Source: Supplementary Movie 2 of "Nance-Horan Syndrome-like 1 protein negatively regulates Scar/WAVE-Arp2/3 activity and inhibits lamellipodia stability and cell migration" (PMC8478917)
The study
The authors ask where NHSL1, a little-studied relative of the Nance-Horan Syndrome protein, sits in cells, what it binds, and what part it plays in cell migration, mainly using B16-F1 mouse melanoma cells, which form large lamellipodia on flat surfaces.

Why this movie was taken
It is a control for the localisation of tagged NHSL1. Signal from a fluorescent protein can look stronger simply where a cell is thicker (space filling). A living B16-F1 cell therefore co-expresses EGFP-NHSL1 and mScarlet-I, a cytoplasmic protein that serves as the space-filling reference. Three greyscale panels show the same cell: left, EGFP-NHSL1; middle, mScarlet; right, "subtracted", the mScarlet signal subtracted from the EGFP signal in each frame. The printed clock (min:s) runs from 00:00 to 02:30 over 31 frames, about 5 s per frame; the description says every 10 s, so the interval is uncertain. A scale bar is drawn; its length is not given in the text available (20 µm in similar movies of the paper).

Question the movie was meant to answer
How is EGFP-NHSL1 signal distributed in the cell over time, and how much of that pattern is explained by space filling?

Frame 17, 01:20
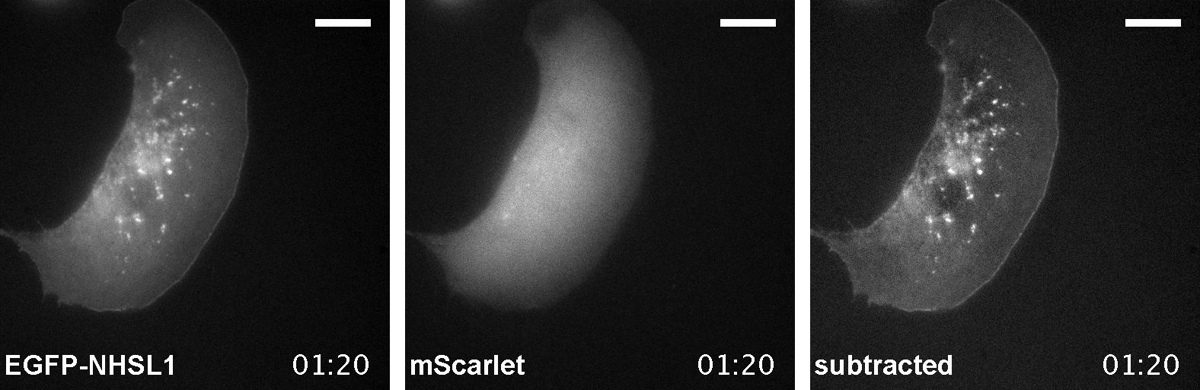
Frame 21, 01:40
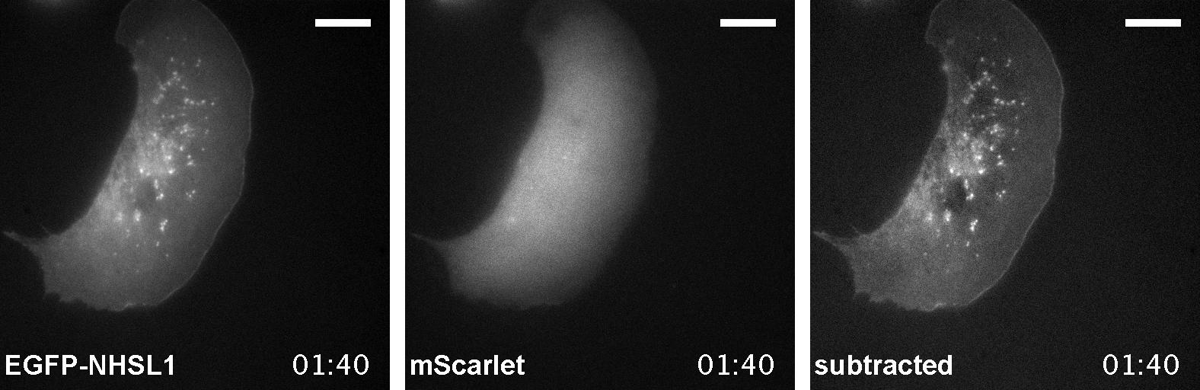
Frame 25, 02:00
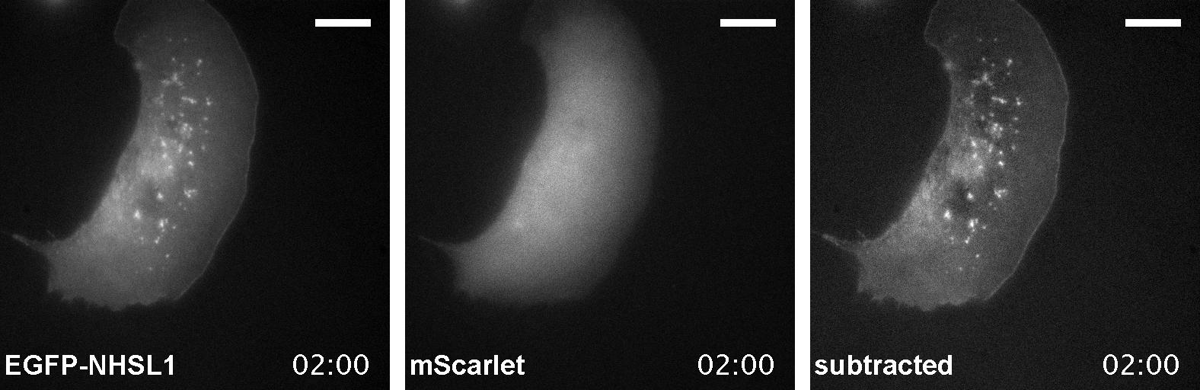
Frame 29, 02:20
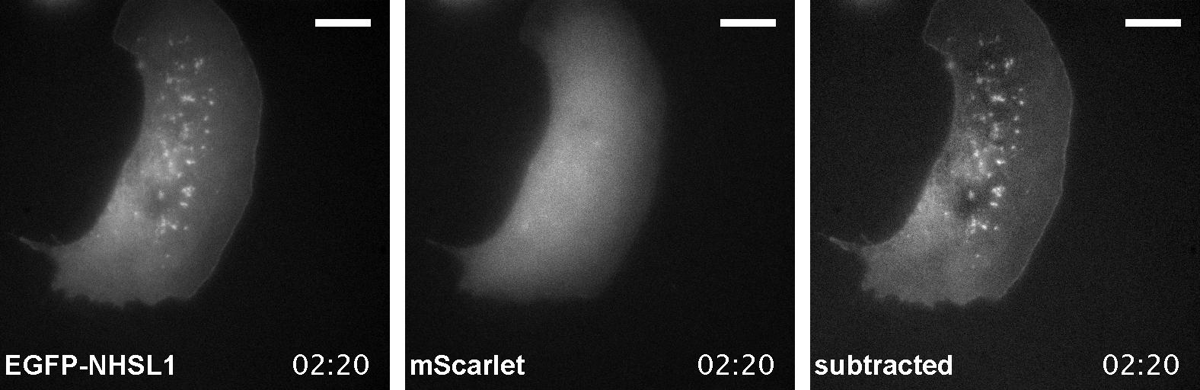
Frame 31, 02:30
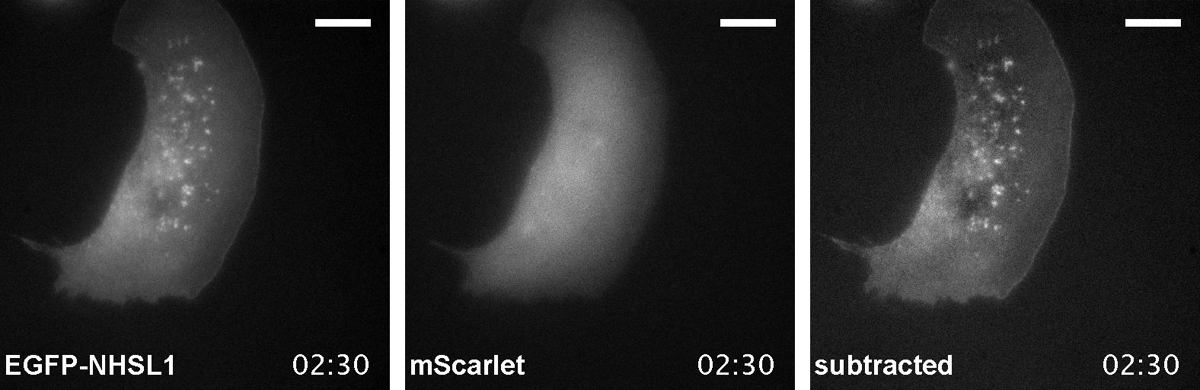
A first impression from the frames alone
NHSL1 leaves the edge progressively as that edge switches from protrusion to lasting retraction. Seen: the continuous NHSL1 line along the lower margin breaks up near the rear corner first. It is then lost over a growing stretch toward the front while this margin stops moving outward, becomes scalloped and draws in slowly. The front keeps a thin NHSL1 line, so the loss is regional. Inference: NHSL1 residence may depend on a protrusion-competent membrane state, such as active Rac and Scar/WAVE, and the loss could precede or follow the switch. Focus drift is a real alternative, because the front rim also weakens and the margin looks softer.

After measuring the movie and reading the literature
NHSL1 leaves the cell edge as protrusion stops
In all seven crawling melanoma cells measured, the thin NHSL1 line at the cell margin was strong where the margin was pushing out and weak or absent where it was drawing back, and in this movie it disappeared stretch by stretch as the lower margin stalled and retracted.

NHSL1 marks the advancing margin of this melanoma cell as a thin line, and the first reader was right that the lower margin loses it. The line is continuous at the start, breaks near the rear corner, and is gone from a growing scalloped stretch by the end, while the front keeps a weaker line. Above the local cytoplasmic slope, the rim falls from about 15-23 grey units to zero below, against about 16 to 6-7 at the front.

What cannot be settled comes first. There is no membrane dye, focal series or Rac sensor, so the cause is untested. The order is unresolved: half-loss comes before zero velocity in some places and after it in others. Tracing the edge in the partner channel weakens the link, to nothing in the Abi1 cell and to a small loss in the Lpd cell; where both traces agree, the loss returns.

What is seen is consistent. The loss moves forwards along the margin with the change from outward to slow inward motion. One small stretch of the front slowed, lost its line and regained it when protrusion resumed. Traced in the NHSL1 channel, retracting margin carried less NHSL1 than protruding margin in 7 of 7 cells and 220 of 220 frames, and the link exceeds every shifted control in 7 of 7. Abi1, Nap1 and Lamellipodin do likewise, one cell each, and so does the one cell with the NHSL1 mutant that cannot bind Scar/WAVE.

Focus drift is real but insufficient: blur that matches the late front would still leave a visible lower rim. Retracting margins are brighter inside in 7 of 7 cells, so thickening probably hides some signal, but relative halo rises in only two.

The best reading is that tagged NHSL1 stays where the margin is protruding. Dependence on active Rac fits the paper's binding data but is inferred.

The source figure of this cell shows only the first frame, and the other stills are also single time points. In the review file the authors say NHSL1 'only localised to protruding lamellipodia' and postpone the time analysis that a referee requested. I found no such plot there or in the passages read of the nearest later NHSL1 paper. The finding is real and mostly expected: it quantifies a stated rule and does not support NHSL1 arriving to trigger retraction. A possible lag of NHSL1 behind its partners, in three cells, is only a lead.

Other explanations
1. Uniform focus drift. Real but not enough. The front rim falls from 13.9 to 5.5 and its edge slope falls. Blurring frame 8 until the front matches frame 31 (sigma 1.5 px) leaves a lower rim of 7.3, while the real one is -0.4. Sole cause: 3%.
2. Local thickening, lifting or ruffling of the margin. For: inner EGFP is brighter on retracting than protruding margin in 7 of 7 cells (e.g. 52 vs 41 in the main cell); in the main lower margin inner EGFP rises 39 to 54, halo 10.0 to 13.4, edge slope falls 16 to 7. Against: halo relative to inner signal is higher on retracting margin in only 2 of 7 cells, by small amounts (0.26 to 0.29; 0.47 to 0.49), so general local defocus is not seen. Contributes to the size of the loss: 40%; sole cause: 8%. A membrane dye is needed.
3. Contour error on a scalloped margin. Matters for the numbers, as the partner-channel tracing shows, but the loss is visible in raw frames. Sole cause: 3%.
4. Bleaching. Same-frame comparison excludes it as sole cause: under 2%.
5. Space filling. The mScarlet profiles show no rim in the main cell at any time.

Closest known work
Nearest: PMC8478917 (source; passages and figures opened). Same protein, cells and movies; states protrusion-only localisation without measuring it. Left as new: the count over 7 cells, the stepwise spread of loss along the margin, the one reversible local loss, and the same pattern in one mutant cell. PMC10272187 (opened, passages): GFP-NHSL1 in B16-F1 strongly enriched at the lamellipodial edge, kymographs and fast FRAP with PPP2R1A in extending lamellipodia; no loss on retraction in the passages read. PMC11696792 (opened, passages): NHSL3 paper; no NHSL1 edge dynamics in the passages read. PMC7380942 (opened, passages): Rac1/RhoA activity follows protrusion-retraction cycles; supports the upstream idea, NHSL1 not mentioned in the passages read. Abstract only: PMC5923236 (actin regulators against protrusion velocity), PMC5730206 (IQGAP1 in B16F10 prefers retracting areas, the opposite pattern). From memory, not checked: WAVE complex, Abi and Lamellipodin leave the lamellipodial tip when protrusion stops.

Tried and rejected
Fixed-threshold edge fell in the halo; replaced in a check. Averages over 94 adjacent rays suggested a two-step loss; rays are not independent, so not claimed. The simple angular-shift null in a check was weak in five of six cells (null maximum 0.41-0.78 vs observed 0.59-0.93) because the protruding sector is broad; replaced by the two-way centred test in a check. Partner-channel tracing weakened the result (stated above). The edge-slope column printed in a check was miscoded and is not used. mScarlet normalised to its own rim was meaningless because it has no rim. Clipped lower margins in a check were corrected in a check. The interior control for rim height was noisy per ray (95th percentile 9.5), so single-ray values are not interpreted. NHSL1 loss as a lead signal before retraction: not supported.

